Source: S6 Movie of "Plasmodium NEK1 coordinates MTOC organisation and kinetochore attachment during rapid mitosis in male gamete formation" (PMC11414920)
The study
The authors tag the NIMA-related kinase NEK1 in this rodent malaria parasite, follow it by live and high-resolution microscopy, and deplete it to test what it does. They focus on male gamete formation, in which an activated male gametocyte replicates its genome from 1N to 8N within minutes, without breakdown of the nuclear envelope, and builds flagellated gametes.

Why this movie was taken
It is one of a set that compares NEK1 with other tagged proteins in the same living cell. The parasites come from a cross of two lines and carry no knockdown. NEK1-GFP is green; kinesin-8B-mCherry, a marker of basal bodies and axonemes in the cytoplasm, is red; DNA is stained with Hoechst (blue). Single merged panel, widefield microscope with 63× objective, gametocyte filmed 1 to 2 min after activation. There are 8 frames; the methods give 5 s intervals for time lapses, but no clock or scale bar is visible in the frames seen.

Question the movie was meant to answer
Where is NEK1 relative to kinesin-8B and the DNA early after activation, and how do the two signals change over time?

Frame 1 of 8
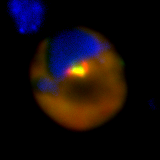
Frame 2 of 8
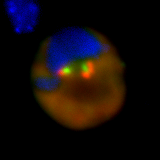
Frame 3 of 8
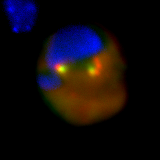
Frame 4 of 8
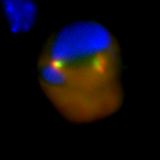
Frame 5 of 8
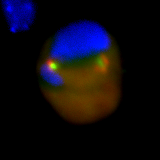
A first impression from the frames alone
NEK1 and kinesin-8B split together, then separate in a fast step followed by a nearly steady, straight glide. Seen: one elongated NEK1 focus becomes two between frames 1 and 2. By eye the first gap is about twice the size of each later increment. Later increments are nearly equal and shrink slightly towards frame 8. The pole-to-pole axis barely rotates or bends, and kinesin-8B keeps its outward offset throughout. Established: the MTOC spans the intact envelope, with basal bodies outside and the spindle pole inside. Inference: a connection is released or a preassembled structure snaps apart, then a spindle elongates at constant speed, with a coupling across the envelope rigid enough to carry basal bodies. The frame interval may hide a gradual start.

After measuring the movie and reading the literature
Malaria spindle poles part without a clear snap
In one dividing malaria parasite cell the paired NEK1 and basal-body signals move apart along a straight line and slow down as they go; the apparent sudden first jump is largely a result of counting from zero when the first frame already holds two blurred spots, although a small extra first step cannot be ruled out.

Faster or 3D imaging, a microtubule inhibitor and laser cutting are the tests this claim needs; none can be run on this file. One run test went partly against my reading: both channels leave about 3 px of extra first step beyond a smooth curve, and without frame 2 a step plus line fits slightly better.

In an activated Plasmodium male gametocyte, a duplicated MTOC with its basal bodies parts to opposite sides of the nucleus. In this one cell the split and straight path are real: NEK1 spacing runs 5.6 to 70.9 px with the axis within about 9 degrees. The first reader's snap followed by a steady glide is not supported. Frame 1 is saturated but fits two lobes 5.5-6 px apart, and kinesin-8B clusters are already about 12 px apart. Counting from zero makes the first gap 2.2 times the later mean; the measured first increment is 1.18 (NEK1) and 1.27 (kinesin-8B) times the second. Increments then shrink in both channels, and a quadratic beats step plus line (AICc 15.1 against 23.1, and 17.0 against 25.9). Kinesin-8B keeps its outward offset at one pole of two.

Only one other movie samples the first onset. In S1 the pair rests at 6.3 px over frames 2-8, ramps up over two to three frames and slows. Subsampling it can mimic the reported factor of two, but the factor ranges from 1.04 to 3.0 with the starting frame. S3 is nearly constant for eight steps, then slows; S2, a second division, accelerates gradually in the right pair. A general rule is not claimed.

What drives the motion is untested. Depleted cells keep joined MTOCs, compatible with a link, but they also lack a spindle. The paper places NEK1 in the outer MTOC, so its joint movement with kinesin-8B does not test rigidity across the envelope.

The paper states that both tetrads duplicate before moving apart and shows this cell in Fig 3H and S3I. The nearest earlier paper reports kinesin-8B tetrads parting in 50 s; SAS4 and ARK2 papers show the same coordination. What remains new is a measured profile from one cell and the S1 dwell. Verdict: a known event, correctly seen, with most of the apparent fast step due to frame-1 blur and sampling, and a small residual step left open.

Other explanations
1) Modestly faster first interval (about 3 px excess) followed by slowing: not excluded; about 30%. Two channels agree, but they share the same frames, focus and clock.
2) Snap followed by constant speed, as first written: about 7%. Constant speed is disfavoured in both channels and S1 shows a ramp, but S1 is the only onset available.
3) Link release as trigger, compatible with either profile: about 30%. S1 has a dwell then movement (1 cell), and NEK1-depleted MTOC pairs stay joined by an NHS-ester-positive structure (text; S6 and S7 Figs). Against: those cells also lack the spindle, so failure to part need not mean an uncut link.
4) Depth: poles partly stacked in z in frame 1 would enlarge the first increment. Not testable in one plane; about 15% as contributor.
5) Dropped or unequal frames: 8 frames here against 20-30 in Methods; using the figure bar read by eye, first-interval speed at 5 s would be about 0.16 um/s, higher than S1 or S3 but similar to S5, whose increments are 11, 13, 11, 9 px. About 20% as contributor.
6) Rigid coupling across the envelope: not tested here, since the paper places NEK1 in the outer MTOC with kinesin-8B. The left-pole offset change speaks against a fixed projected geometry, though rotation could cause it.

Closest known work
Nearest: PMC6696982 (opened, passages): kinesin-8B-GFP 'duplicated tetrad foci ... moving apart from each other in 50 s', frames every 5 s. Same event and red marker; no NEK1 and no distance curve in the passages read. What is left as new is only the measured distance profile of this cell and the S1 dwell.
PMC9098390 (opened, passages): SAS4 tetrad inside four kinesin-8B foci splits and parts, with an NDC80 bridge between; same co-movement, other inner protein.
PMC10499817 (opened, passages): ARK2-GFP with kinesin-8B-mCherry; spindle and basal bodies coordinated; no speed profile in the passages read.
PMC12092005 (opened, passages): SUN1-ALLAN links nuclear pole and basal body segregation; different method, candidate for the coupling.
PMC7340582 and PMC7591757 (opened, passages): NDC80 bridge and kinesin-5; no separation kinetics found.
PMC8789139 and PMC7295595 (search abstracts only): bipartite MTOC; three-phase spindle elongation in fission yeast.

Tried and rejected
Saturation: handled by censored fits, tested on synthetic pairs. One elongated spot in frame 1: worse fit. Step + straight line: worse in both channels but not when frame 2 is removed. Duplicate frames: none. Drift: reference nucleus moves about 4 px in x from frame 1 to 2, then less; it does not alter pole-to-pole distance. Longer first interval judged from bleaching: red mean ratio 0.89 from frame 1 to 2, not larger than later steps, weak evidence because display background was adjusted. Absolute speeds across movies: not relied on. S1 frame 1 fit poor (rms 38), so the dwell rests on frames 2-8. Uncorrected AIC in a check replaced by AICc in a check because n is 8.

